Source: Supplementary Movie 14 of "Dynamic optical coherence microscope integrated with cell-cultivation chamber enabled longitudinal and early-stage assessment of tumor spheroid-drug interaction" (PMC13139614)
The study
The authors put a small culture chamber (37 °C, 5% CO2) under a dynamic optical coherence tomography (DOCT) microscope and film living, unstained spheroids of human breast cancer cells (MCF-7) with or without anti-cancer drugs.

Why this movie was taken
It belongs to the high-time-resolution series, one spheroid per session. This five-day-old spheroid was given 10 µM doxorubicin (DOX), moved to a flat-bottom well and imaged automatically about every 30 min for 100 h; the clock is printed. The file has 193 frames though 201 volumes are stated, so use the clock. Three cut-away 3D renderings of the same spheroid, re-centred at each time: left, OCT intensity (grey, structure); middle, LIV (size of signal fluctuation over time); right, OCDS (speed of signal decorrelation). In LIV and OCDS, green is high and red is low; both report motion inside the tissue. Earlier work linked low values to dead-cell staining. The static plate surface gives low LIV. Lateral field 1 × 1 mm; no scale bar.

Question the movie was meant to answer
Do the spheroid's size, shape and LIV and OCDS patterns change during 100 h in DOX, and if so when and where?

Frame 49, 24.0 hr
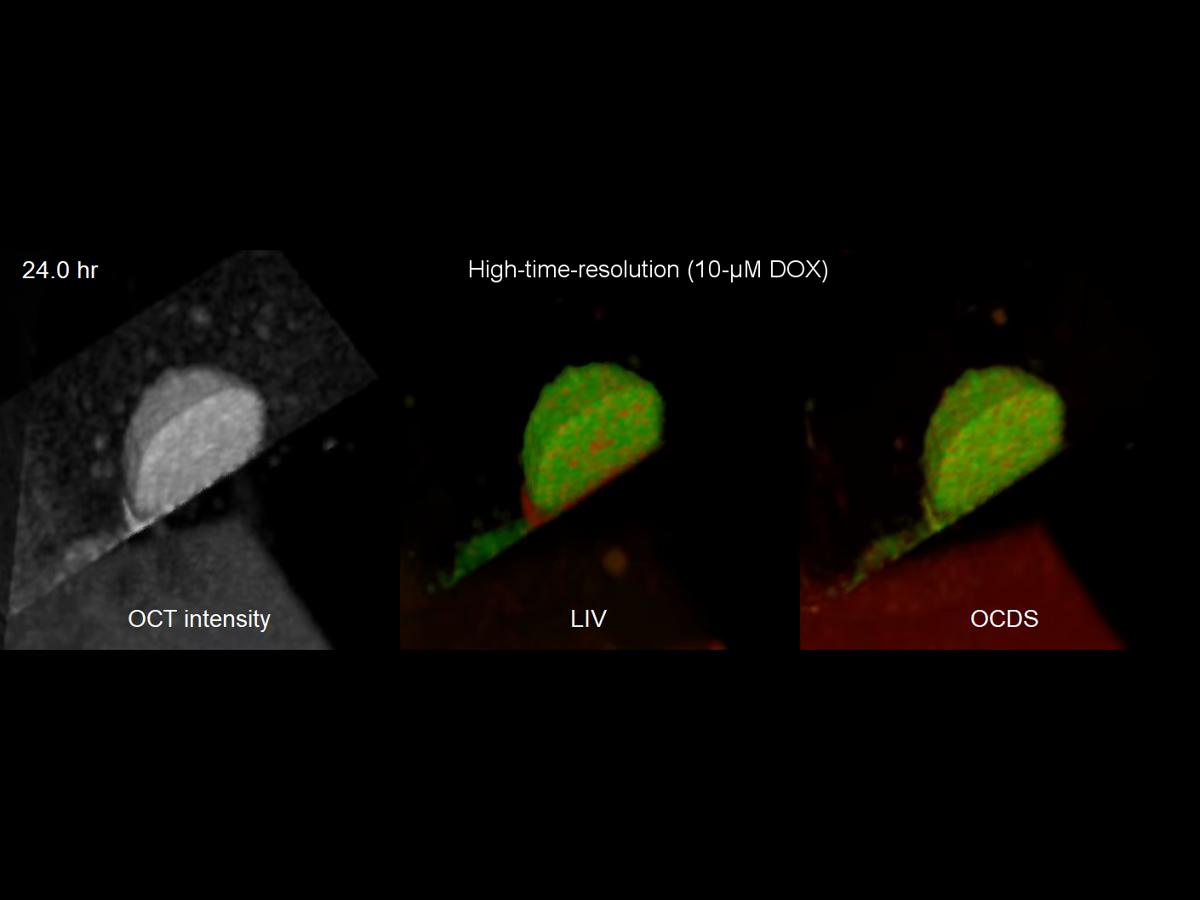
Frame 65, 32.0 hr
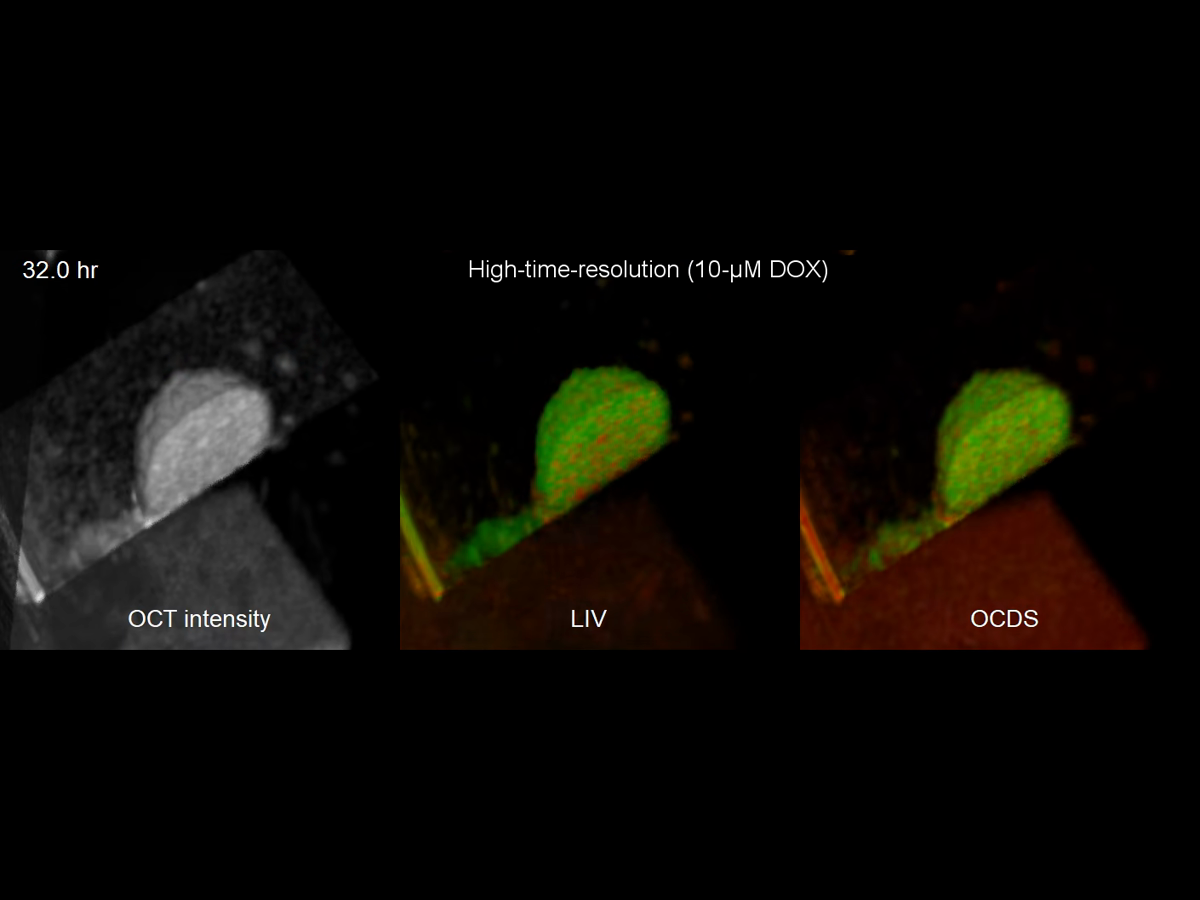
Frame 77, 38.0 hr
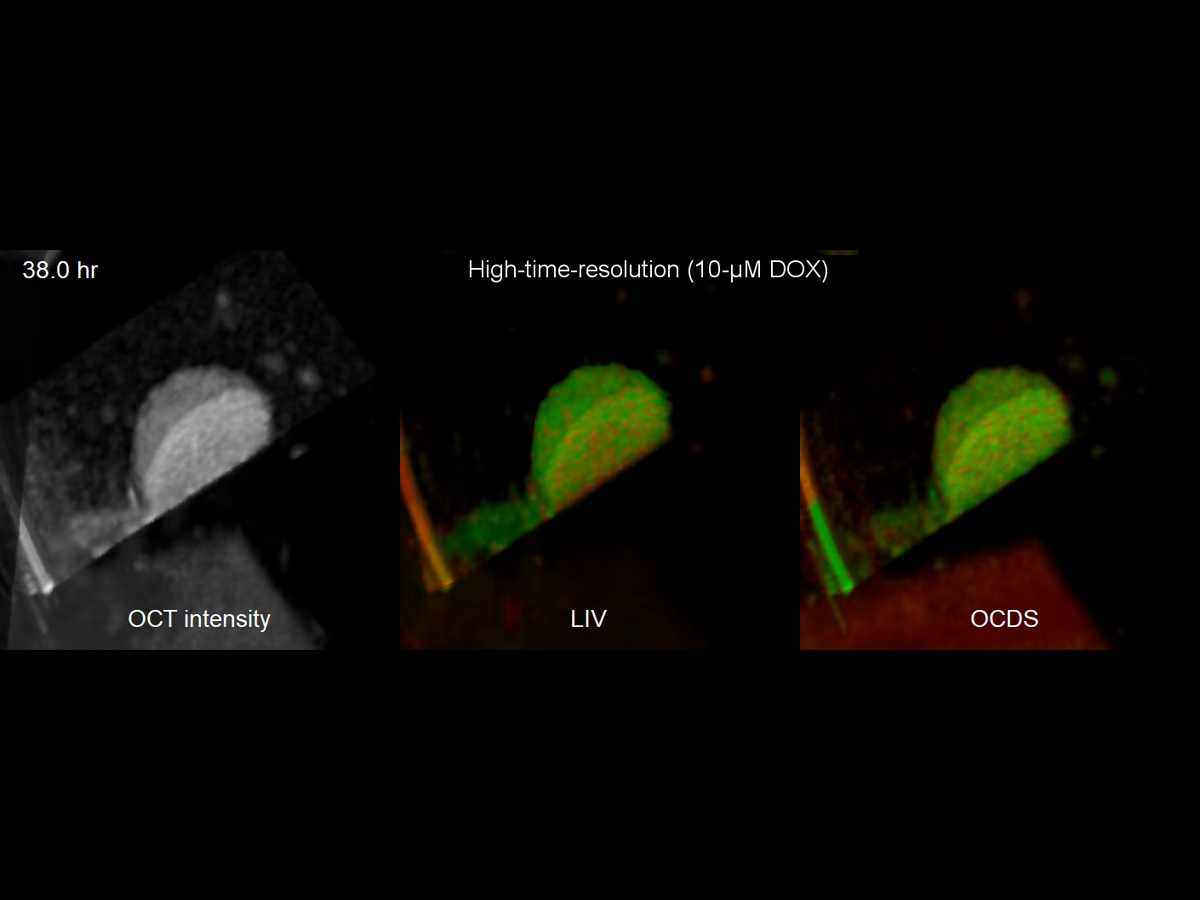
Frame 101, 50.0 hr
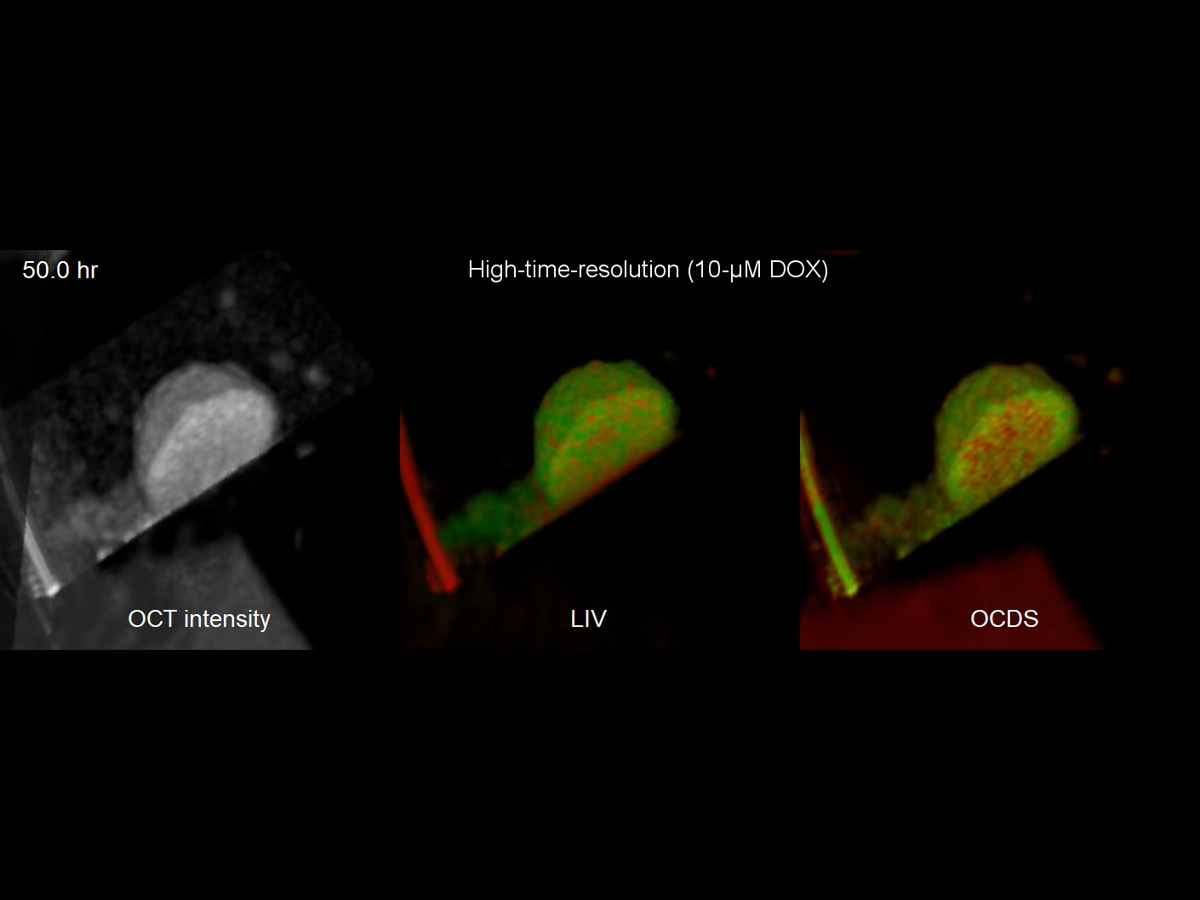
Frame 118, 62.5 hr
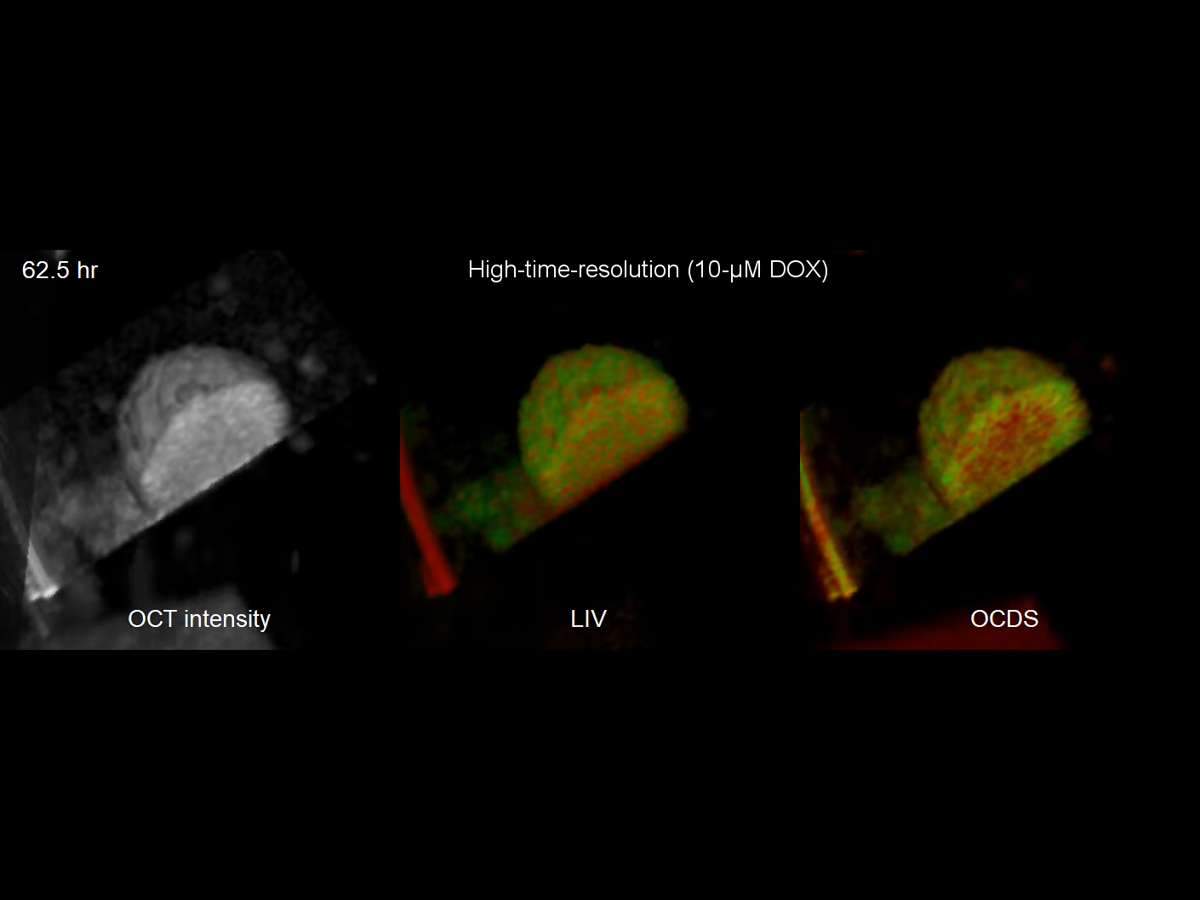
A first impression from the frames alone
Several readouts turn within a few hours at about 42 h, as if the tissue changes state. Frames: the cut face stops shrinking at about 42 h. The first sparse low-OCDS flecks appear at 40 h and gather inside by 44 h, and the outer surface starts losing LIV and slowing at about 42 h. Before this, LIV fell while size shrank slightly and OCDS stayed high; afterwards size rises and OCDS falls. Established: MCF-7 cells lack caspase-3, and DNA damage can end in arrest or slow, non-classical death after a long delay. Inference: damaged cells may pass a shared threshold, such as falling ATP, failing volume control or loss of membrane integrity, that both slows transport and lets cells take up water. The untreated spheroid forms a slow core from about 30 h, so the inner slowing alone is not the marker; the coincidence with the size reversal and surface change is.

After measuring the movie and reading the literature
Drug-treated tumour ball slows, then begins to swell
In one doxorubicin-treated tumour ball, internal motion began to fall and shrinking turned to swelling at roughly 32-43 hours, but the other treated balls in the paper slow without sustained swelling, so a single shared switch is not supported.

First, what could not be done or came out against the claim. The tests that a 'change of state' needs, namely ATP, mitochondrial and membrane reporters and 3D change points in several replicates, cannot be run on these files. The coincidence was absent in the one other movie at this dose that I measured.

The main movie is one spheroid. I segmented the cut face and outer dome in every frame, corrected the clock for the gap after 58 h, and fitted change points. Something does bend. The cut face shrinks until about 40 h and then grows. OCDS stays high and then declines inside, at the rim and on the surface. Surface LIV recovers between about 20 and 38 h and then drops. The red flecks at 40-44 h are this decline crossing a colour threshold. Cut-face LIV does not take part: it falls from the start.

The bends are gradual. Depending on the window they fall anywhere from 32 to 43 h, and in one window all six lie at 37.5-41 h. I therefore claim neither a simultaneous switch nor an order. The plate and neighbouring debris show no OCDS step at 42 h, although face intensity and plate visibility begin to drift then.

The proposed shared threshold for slowing and swelling is not supported. In the Study-1 movie at the same dose, OCDS falls from about 48-64 h while the spheroid shrinks; a second Study-1 spheroid looks alike. In Fig. 8 only 1 of 3 replicates swells continuously, yet mean OCDS of the other two also declines from about 40 h. In favour of a link, the 2024 paper found swelling together with slowing at 10 µM.

The main elements are in print. Fig. 8d and Fig. S11d mark the OCDS turn near 40 h. Fig. 8f plots this spheroid's volume minimum and swelling, Fig. 7 and Fig. S4 show it before and after, and the text suggests membrane rupture and lost adhesion. The 2024 paper reports swelling at this dose with the same explanation. Left over, in the passages I read, is the near-coincidence and the surface LIV recovery and drop, in one spheroid.

Best explanation (about 0.7): delayed loss of intracellular motion, plus a separable, sample-dependent swelling beginning near the same time. The bends are seen; cell death, energy failure and membrane leak are untested. Low score: a real bend, mostly plotted already, with an unsupported single-switch reading.

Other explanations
(a) One shared threshold for slowing and swelling. The needed tests (ATP, mitochondrial and membrane reporters; per-replicate 3D change points) cannot be run here. For: bends coincide within fit error; the 2024 spheroids both slow and swell. Against: slowing without sustained swelling in replicates 2-3 and in Study-1; cut-face LIV falls from the start. Probability 0.15.

(b) Instrument, medium or chamber event at about 42 h. For: face intensity bends at 40.5-42.5 h; plate visibility starts to drift then; the chamber log shown covers 24 h only. Against: plate OCDS hue stays low until about 57 h apart from isolated spikes and the debris tail's OCDS hue does not step; replicates measured at other times also turn near 40 h. Probability 0.1.

(c) Cut-plane or rendering artefact. For: area and colours come from 2D renderings. Against: the authors' 3D volume of sample-1 has a shallow minimum around 40-45 h, and equatorial sections show the same sequence. Probability 0.05.

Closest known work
PMC13139614 (source, opened): same spheroid; plots the OCDS turn near 40 h and sample-1 volume, suggests membrane rupture. Left as new: only the near-coincidence and the surface LIV recovery then drop, n = 1.

PMC10858208 (nearest other paper, opened by passages): same group, MCF-7, 10 µM DOX at 1, 3, 6 days; significant swelling, falling LIV and OCDS, low-OCDS region surrounded by high OCDS; membrane damage and loosened bonds proposed. Differs: different spheroids at three times, so no onset time.

PMC10505213, PMC8606131 (search listings only, not opened): D-OCT of spheroids with other drugs, and the method.

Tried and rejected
First segmentation missed the dome late and failed on the control; replaced. An earlier run gave no output. My first claim that OCDS leads the size change by 3-6 h was withdrawn: it depends on the fit window. Silhouette area and dome top are too noisy in the main movie. The plate-edge trace is limited by its window. Control silhouette jumps at about 42 h where a floating mass is included or lost, so it was not used; control dome intensity has its own break at about 34.5 h. Movie 4 used fixed regions, so its late dome values are rough. Three literature searches only; no claim of absence is made.

